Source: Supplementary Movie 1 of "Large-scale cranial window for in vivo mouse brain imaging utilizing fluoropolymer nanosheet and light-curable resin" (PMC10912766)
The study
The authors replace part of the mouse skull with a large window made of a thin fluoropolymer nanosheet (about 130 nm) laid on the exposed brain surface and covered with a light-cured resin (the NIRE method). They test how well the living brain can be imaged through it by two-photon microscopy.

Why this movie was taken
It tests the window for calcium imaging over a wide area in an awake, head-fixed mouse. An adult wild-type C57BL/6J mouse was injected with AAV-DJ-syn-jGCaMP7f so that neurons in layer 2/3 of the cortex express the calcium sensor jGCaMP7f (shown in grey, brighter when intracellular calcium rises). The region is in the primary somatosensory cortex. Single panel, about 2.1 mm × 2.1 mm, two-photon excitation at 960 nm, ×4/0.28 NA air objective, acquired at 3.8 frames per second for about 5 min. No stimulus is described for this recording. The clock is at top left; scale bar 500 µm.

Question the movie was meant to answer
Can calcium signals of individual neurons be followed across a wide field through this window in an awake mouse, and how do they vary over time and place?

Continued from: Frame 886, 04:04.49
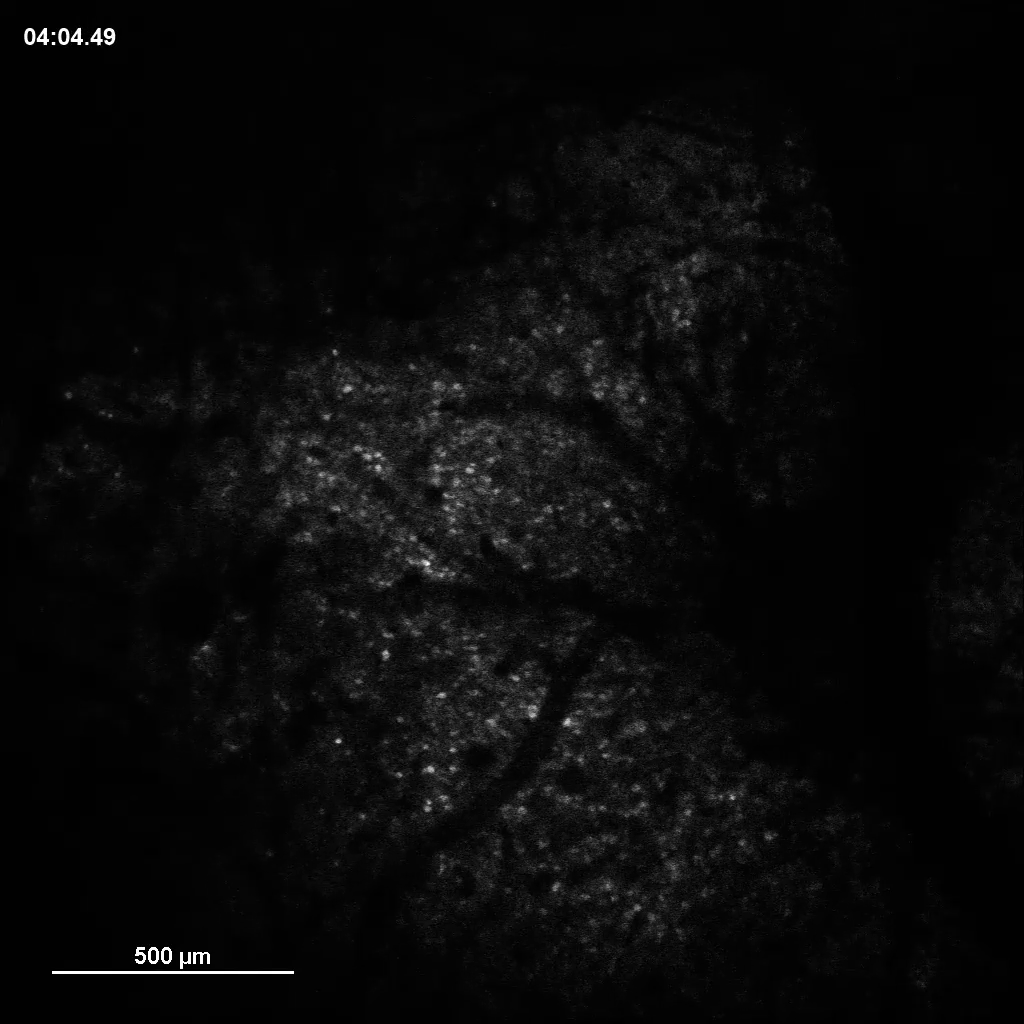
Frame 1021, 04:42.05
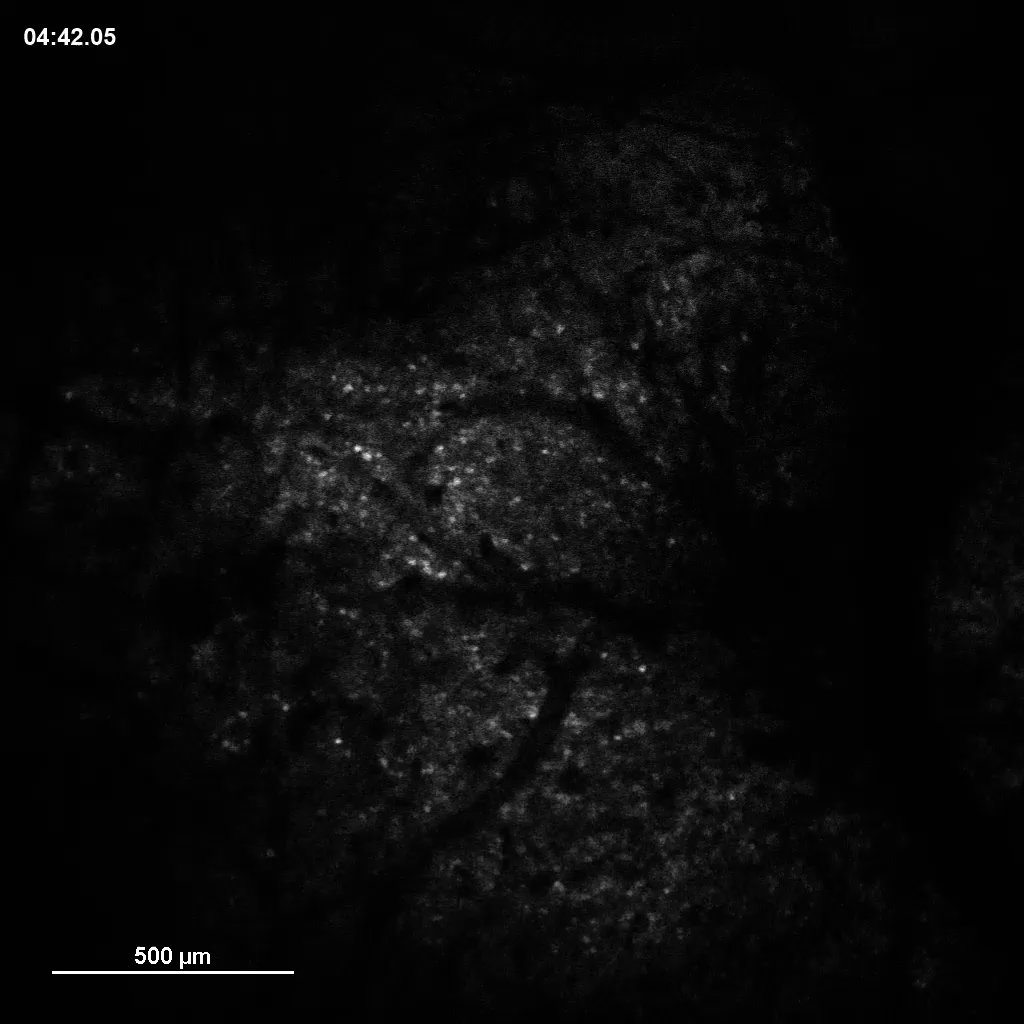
Layer 2/3 returns to sparse, staggered firing with no field-wide bout. The spot below and left of the central vessel dims by 257 s, partly returns at 263 s and is nearly gone by 276 s, suggesting two bouts of spiking with calcium clearance between them. An inner arch cell steps up at about 245–254 s and again at 265–267 s and is still bright at 276 s, when a close neighbour, silent until then, jumps. Their different histories argue against a lasting shared drive. A soma at the arch's left end peaks near 269–270 s. The isolated lower-left cell stays bright throughout.

By 282 s two members of the upper diagonal-vessel group are bright again, having risen in steps between about 274 and 281 s, while a third nearby does not join. The tissue below the central vessel changes little over these seconds, so displacement is an unlikely cause and spiking in those cells probably explains their return. A soma on the far side of the descending vessel, after a small pulse near 270 s, brightens strongly at 278–282 s while its surroundings do not, again favouring new calcium entry.

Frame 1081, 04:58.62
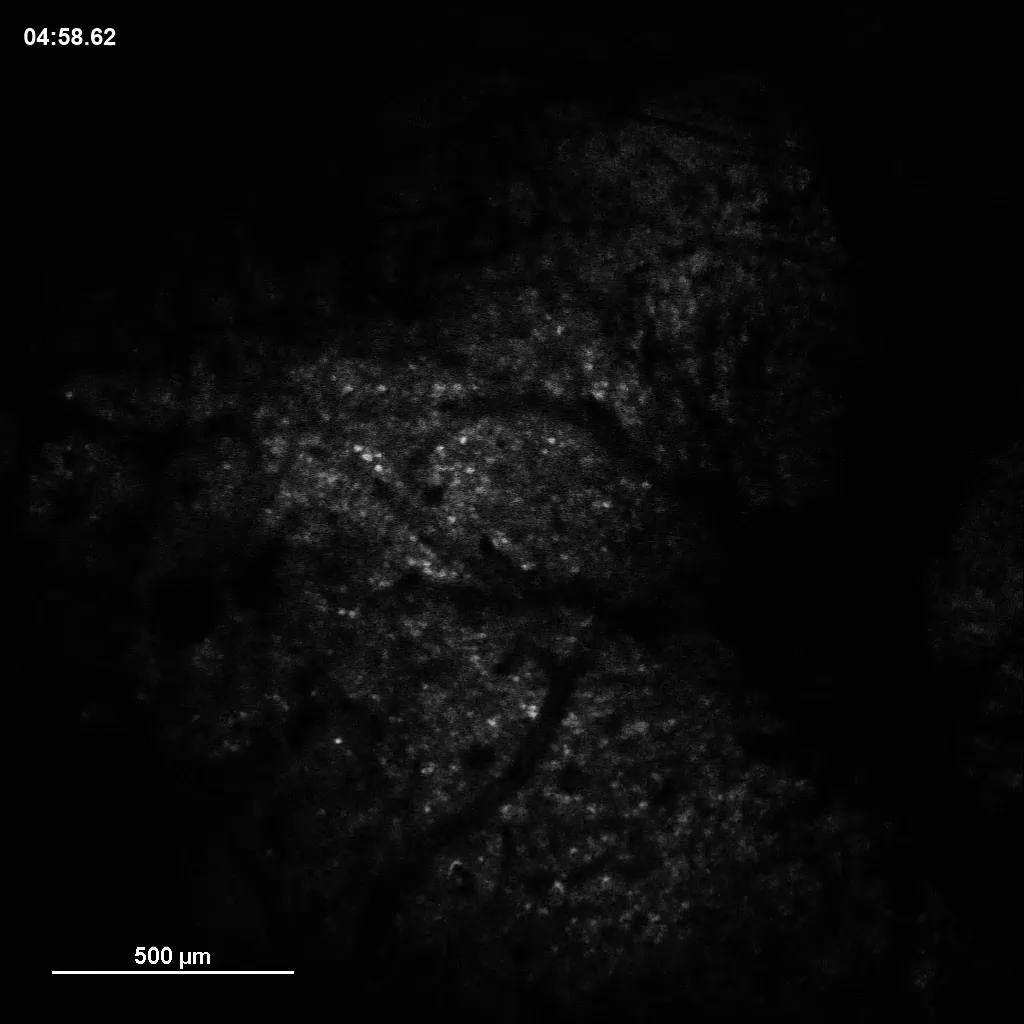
Layer 2/3 neurons are still firing in short, staggered bouts as the recording ends. The soma on the far side of the descending vessel fades smoothly from 282 s and has lost about half its signal by 290 s, as expected when spiking stops and calcium is cleared. An inner arch cell peaks near 285 s and falls by 290 s. Two touching somata against the descending vessel then brighten one after the other: the first rises at about 286–290 s and is already fading when the second rises at 291–293 s. This order need not mean common input and could be chance. Below the central vessel's left end, a different soma from the one active at 240–263 s, lying about 110 µm from it, jumps at 286–290 s and fades by 299 s.

In the upper diagonal-vessel group one cell stays bright while another fades, and at 295–298 s that cell and a third rise sharply, so three neighbours are bright at 299 s. Renewed firing is likely. A curved labelled rim around a small lower vessel also brightens, probably with calcium in a cell or process there.

After about 5 min single somata still brighten clearly, so any bleaching has not hidden their calcium signals.

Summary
Layer 2/3 neurons of the awake mouse's somatosensory cortex integrate thalamic and cortical input. When one spikes, calcium enters, jGCaMP7f brightens, and the signal fades as calcium is cleared. Over about 5 min, without any described stimulus, activity took two forms. Most of the time a scattered minority of somata brightened one by one, each rising in a few seconds and fading with a half-time of typically about 5 s. On top of this came population bouts, beginning near 8, 22–23, 47, 183, 216 and 236 s, in which roughly 15–25% of the somata that can be followed brightened within six seconds, against about a tenth in quieter stretches, and the neuropil rose with them by about 5–40% depending on place. Between about 60 and 183 s, and after about 250 s, no comparable bout occurred.

Shared drive from arousal or movement is the likely cause: in other mice, running engages about 30% of layer 2/3 neurons (PMC6565743) and dilates cortical arteries (PMC7556878), and here the descending vessel usually broadens briefly at bout onset. Behaviour was not recorded, and brief brain movement probably contributes, most clearly to the joint dimming at 44–46 s. During bouts many cells gain signal and few lose it, so refocusing is not the main explanation.

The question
The movie answers this well for single cells. Somata can be followed across at least the central millimetre, and the tissue stays in place sideways. The soma across the arched patch, nearly silent at 148 s and back by 155 s, shows activity stopping and resuming. The dim outer field is harder to resolve into cells, yet its neuropil follows the same bouts, and near 189 s the far edge led the centre by about five seconds. Activity therefore varies both from cell to cell and with a drive common to the field. Because the fade here is much slower than the 0.3 s reported for the sensor in another preparation (PMC10060165), brightness marks when a burst starts better than when it ends. Heavy sensor loading or tapering spike trains could explain that. Spike counts and causes remain unknown.

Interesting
Somata along the upper diagonal vessel, prominent together near 186, 216–218 and 299 s, look like a local ensemble. Most pairs among them nevertheless vary almost independently over the movie, and active neighbours 25–60 µm apart are no more correlated than cells 500 µm apart. Shared field-wide bouts therefore explain their joint prominence better than a private circuit. My confidence is moderate. Traces with neuropil subtraction and recorded behaviour would test it.

The isolated lower-left cell never goes dark and rises and falls slightly every few seconds. It could be a frequently firing neuron, perhaps an interneuron, or one overloaded with sensor, and its display is near its ceiling, which hides large rises. Targeted electrical recording, interneuron labelling and a check for sensor filling the nucleus would test this.

A curved labelled rim beside a small lower vessel lights up near 47–55 s and again several times, up to 299 s. In the first episode it rises and falls over seconds as the somata do. Calcium in a cell or process there is more likely than a return to the same depth, with moderate confidence. Body video, a vessel dye and volumetric imaging would test it.

